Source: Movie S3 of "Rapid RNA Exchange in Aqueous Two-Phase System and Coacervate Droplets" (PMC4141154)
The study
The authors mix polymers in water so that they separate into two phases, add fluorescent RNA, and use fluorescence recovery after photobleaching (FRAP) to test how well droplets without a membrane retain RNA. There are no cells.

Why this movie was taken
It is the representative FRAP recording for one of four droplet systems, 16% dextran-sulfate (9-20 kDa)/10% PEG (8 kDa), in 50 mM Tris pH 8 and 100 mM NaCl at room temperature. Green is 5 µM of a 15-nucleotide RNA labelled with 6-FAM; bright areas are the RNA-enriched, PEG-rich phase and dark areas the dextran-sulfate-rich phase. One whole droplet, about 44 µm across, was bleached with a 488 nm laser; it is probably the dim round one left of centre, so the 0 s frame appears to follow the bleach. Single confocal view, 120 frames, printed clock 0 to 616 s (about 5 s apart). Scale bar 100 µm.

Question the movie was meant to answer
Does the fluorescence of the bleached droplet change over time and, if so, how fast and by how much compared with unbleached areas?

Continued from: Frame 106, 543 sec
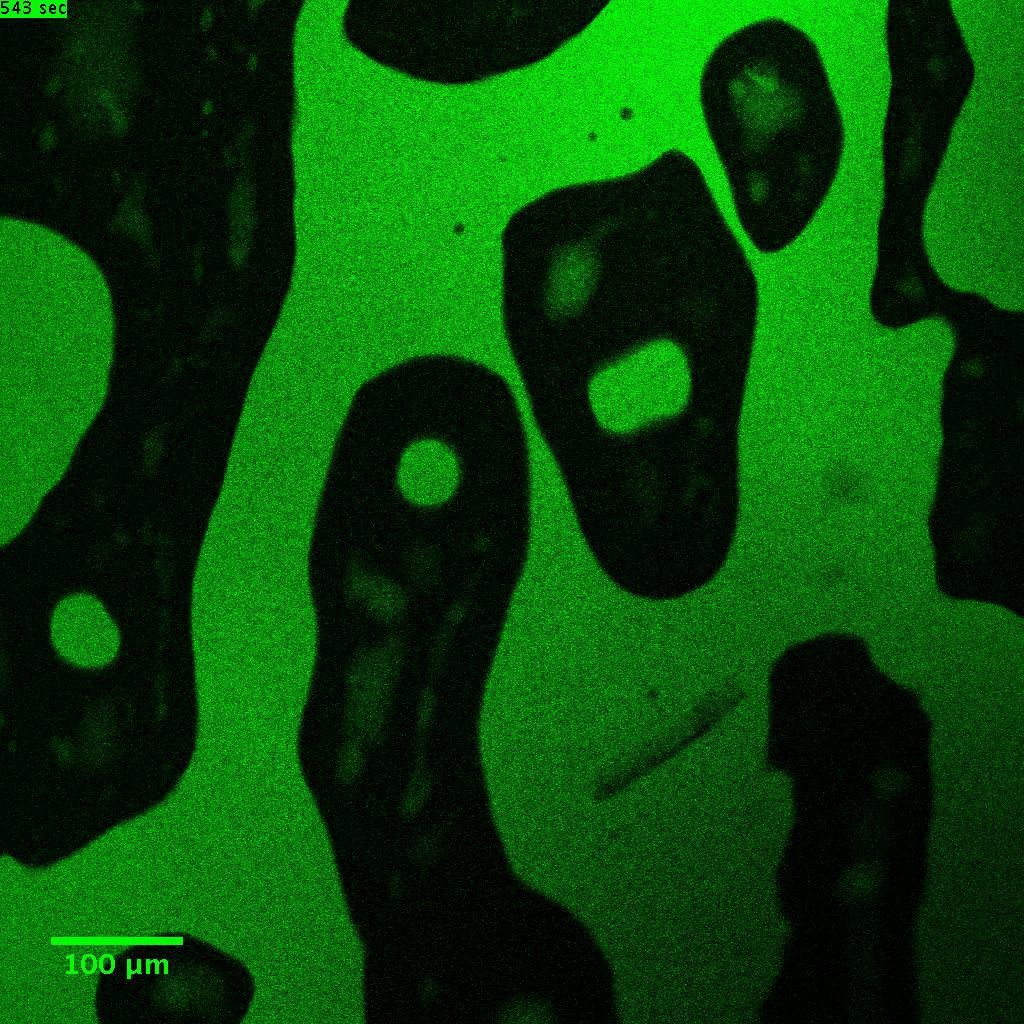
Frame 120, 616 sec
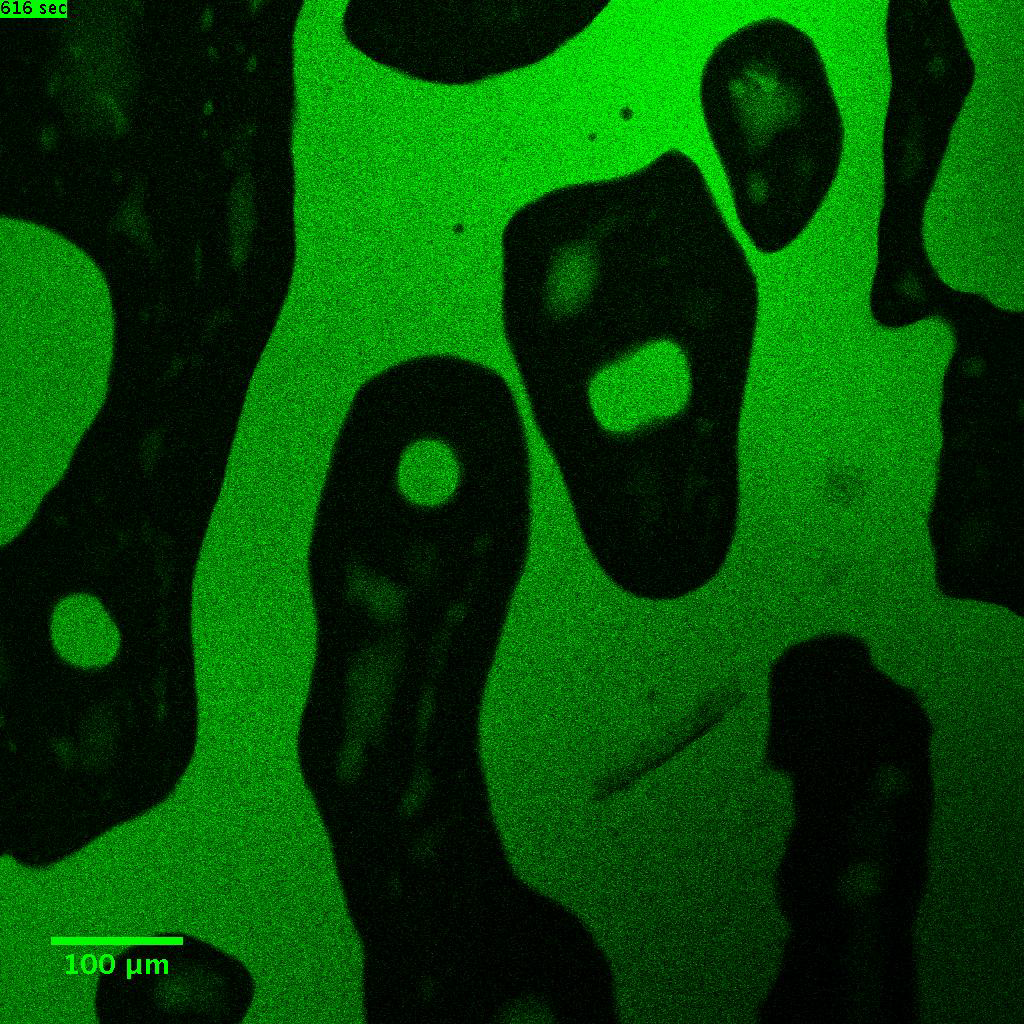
The droplet ends the recording on the same plateau: from 543 to 616 s its fluorescence shows no gain beyond the noise and stays within a few percent of the nearby continuous PEG-rich phase. The unbleached droplets drift down by about a percent, so imaging costs little signal. The finger's tip has stopped moving.

Over the whole movie, the droplet makes half of its recovery in about 65 s, most of it within four minutes, and is flat from about 390 s. The simplest reading is that labelled RNA crosses the RNA-poor dextran-sulfate-rich phase and replaces bleached strands, while the polymers maintain the concentration difference. The halo that filled in step with the droplet supports this route. The compartment therefore outlasts its contents.

Only one 15-nucleotide strand was followed. In coacervate droplets of a different chemistry, a 12-nucleotide RNA recovered with a half-time of 22 s and a 39-nucleotide ribozyme with about 190 s (PMC6128941), so longer or folded RNAs would probably exchange more slowly here too. Any dye detached from RNA would also contribute to the recovery.

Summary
Two immiscible polymer solutions form compartments without membranes. The 15-nucleotide RNA concentrates in the PEG-rich phase, and the dextran-sulfate-rich phase stays nearly dark, probably because its negatively charged polymer disfavours RNA. Bleaching one whole droplet leaves it at about a fifth of the nearby continuous PEG-rich signal, so mixing within it cannot restore its brightness. It reaches 66% of that reference by 77 s, 84% by 155 s and 93% by 233 s, gains a few percent more until about 390 s, and then stays flat to 616 s.

The droplet neither fuses nor moves. The dextran-sulfate-rich phase around it begins depleted of signal, most strongly beside the droplet, and refills on a similar time scale. The simplest explanation is that intact labelled strands enter through this RNA-poor phase while bleached strands leave, until the two flows balance. The droplet fills evenly while a gradient persists outside it, so supply through the surrounding phase, rather than mixing inside, probably sets the pace. Polymer partitioning thus maintains the RNA concentration difference while individual strands turn over. Late in the recording, the tip of the surrounding domain advances a few micrometres without affecting the droplet's RNA.

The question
Yes, the bleached droplet recovers. The rise follows a single exponential with a time constant of about 90 to 95 s, or a half-time of about 65 s. The plateau is about 98% of the nearby continuous PEG-rich phase, with an uncertainty of several percent from uneven illumination. It lies slightly above one unbleached droplet and below another that sits in a more strongly lit area. Unbleached droplets lose only about 3 to 5% over the movie, so imaging explains neither the rise nor the plateau.

The movie therefore answers that recovery takes minutes and is nearly complete. Without a prebleach image, it cannot exclude a slow fraction of a few percent. It supports rapid exchange of this one short RNA, probably through the dextran-sulfate-rich phase; a contribution from an out-of-plane connection or from dye recovery is not excluded.

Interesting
1. The dextran-sulfate-rich phase carries a dark halo at 0 s, reaching some 50 µm from the droplet, and fills in with time constants of about 100 s beside the droplet and 140 s further away. Unbleached droplets show no halo. The PEG-rich phase around the finger also brightens by a few percent at first. Bleaching light may have made the first dip, but free diffusion should have erased it sooner, so the droplet was probably still releasing bleached strands. I am fairly confident of the halo, less of its cause. Bleaching an equal area of dextran-sulfate-rich phase with no droplet in it would test this.

2. The recovery time fits supply through the outer phase. The theory for that case (PMC11424094), with a partition ratio near 12 and a radius near 25 µm, would need RNA to diffuse at roughly 25 µm² per second there, plausible for a crowded polymer solution. The ratio is a lower bound, because out-of-focus light adds to the dark phase. I am moderately confident. Comparing droplet sizes, for which time should grow with the square of the radius, would test it.

3. The finger's tip is still for six minutes, then advances about 4 to 5 µm between about 375 and 530 s, first along one half and then the other, and stops rounded. This looks like a contact line on the glass slipping from pinned points. I am confident of the movement, unsure of the cause. Passivated glass and z-stacks would help.

